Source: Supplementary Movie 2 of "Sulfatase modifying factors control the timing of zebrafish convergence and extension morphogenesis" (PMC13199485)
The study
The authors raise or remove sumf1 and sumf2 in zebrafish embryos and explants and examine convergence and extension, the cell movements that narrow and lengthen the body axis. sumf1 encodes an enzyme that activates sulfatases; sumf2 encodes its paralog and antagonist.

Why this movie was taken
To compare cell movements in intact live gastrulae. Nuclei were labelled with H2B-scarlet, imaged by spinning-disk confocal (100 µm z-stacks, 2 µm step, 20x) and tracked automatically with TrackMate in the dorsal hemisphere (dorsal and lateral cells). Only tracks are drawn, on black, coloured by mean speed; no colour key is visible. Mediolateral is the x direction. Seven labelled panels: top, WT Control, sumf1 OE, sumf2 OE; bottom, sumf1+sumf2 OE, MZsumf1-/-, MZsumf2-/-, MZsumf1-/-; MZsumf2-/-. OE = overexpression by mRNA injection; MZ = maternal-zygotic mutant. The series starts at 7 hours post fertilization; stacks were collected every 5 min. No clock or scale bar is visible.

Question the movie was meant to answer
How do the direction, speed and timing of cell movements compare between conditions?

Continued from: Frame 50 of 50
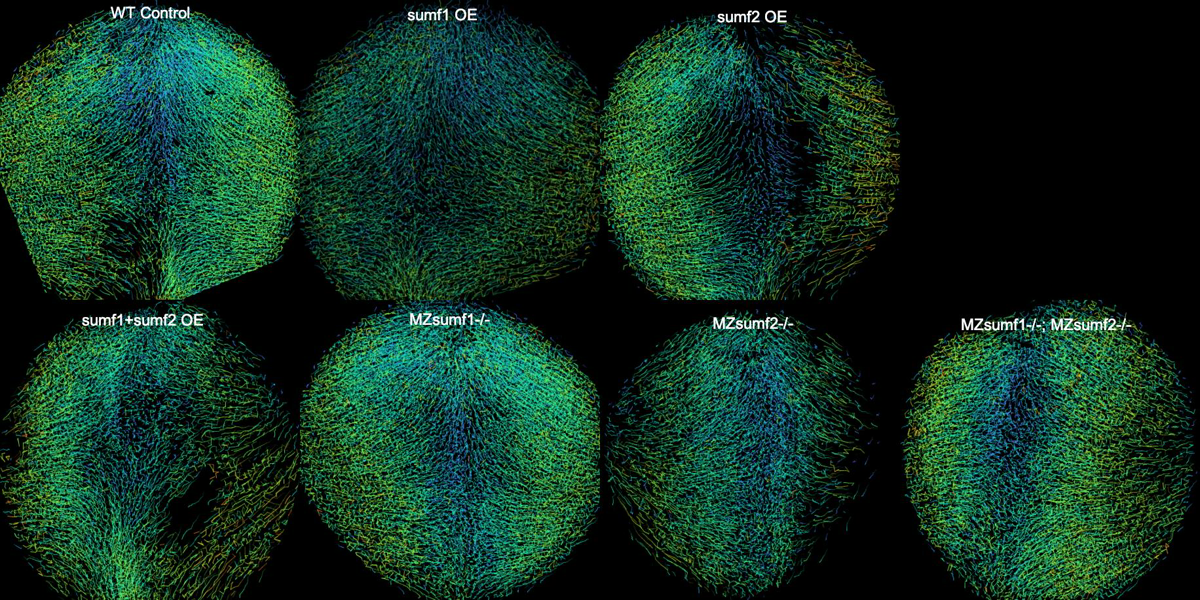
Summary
Zebrafish gastrulation shifts from epiboly, which spreads cells vegetally over the yolk, to convergence and extension, which gathers cells dorsally and lengthens the axis. Times assume one stack per frame. Near 7 hpf (frame 2), tracks are short and no axis is narrowed. By 8 hpf (frame 13), most marginal cells follow vegetal paths, while animal flank cells of the double mutant already move inward. By 8.5–9 hpf (frames 19–25), midline cells toward the animal pole turn animalward in wild type, sumf2 OE and the single mutants, so tissue flows in from the sides and, increasingly, out at both ends. By 10.5–11 hpf (frames 43–50), a slow midline stripe lies at the centre of this saddle in most embryos.

A dorsal divergence point and slow centre are known in normal gastrulae (PMC8481280, PMC7250581). Mediolateral intercalation is the accepted driver, but neighbour exchange is not shown. Sulfatases could tune the process through heparan sulfate: in Xenopus, excess Sulf1 enhances Wnt11b activity and reduces convergent extension of explants (PMC4379729). The movie reports movement alone.

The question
The movie answers this partly. Direction is clearest: vegetal paths give way to midline-directed ones in all seven embryos by frames 46–50, so neither gene is strictly required. Timing is suggestive. Both flanks move inward by frames 11–14 in the double mutant, 16–19 in MZsumf1-/-, and 23–26 in wild type, but only by 29–32 in sumf1 OE and MZsumf2-/-. The control in the paper's sulf1 movie converges by frames 11–19, so the early onsets lie within control variation; the two late ones do not. The paper's explants agree: sumf1 OE and MZsumf2-/- elongate late. Sumf1+sumf2 OE forms no sharp midline. Speed cannot be ranked without a colour key; within embryos, flanks are faster than midline. One embryo each, with differing tilt and perhaps stage, leaves genotype effects unproven.

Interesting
1. In sumf1 OE, a broad band of fast, sparse nuclei runs ahead of the dense margin (frames 2, 13), though MZsumf1-/- starts with a similar one. The sumf1 OE margin catches up with wild type's by frame 22, while its dorsal turn still lags. Convergence may thus be delayed independently of epiboly. Confidence is low because tilt and unequal detection could mimic this. Label each layer and measure their margins in stage-matched embryos.

2. Sparse regions persist beside the midline in sumf2 OE and off-centre in sumf1+sumf2 OE (frames 31–50). The control in the sulf1 movie has one too, so a genotype effect is unlikely to be the whole cause; patchy labelling, tracking loss or cells leaving faster than they are replaced all remain possible. I am confident of the sparse tracks, not their cause. Count nuclei in unprojected stacks with a uniform transgenic label and check cell death.

3. The midline stays slow while flank cells move faster, and the slow stripe narrows in most embryos (frames 31–50), last in sumf1 OE. Opposing flows may cancel there while cells intercalate locally and leave animalward and vegetally. I am confident of the pattern, less of the mechanism. Membrane labelling and three-dimensional tracks would measure neighbour exchange and tissue strain.

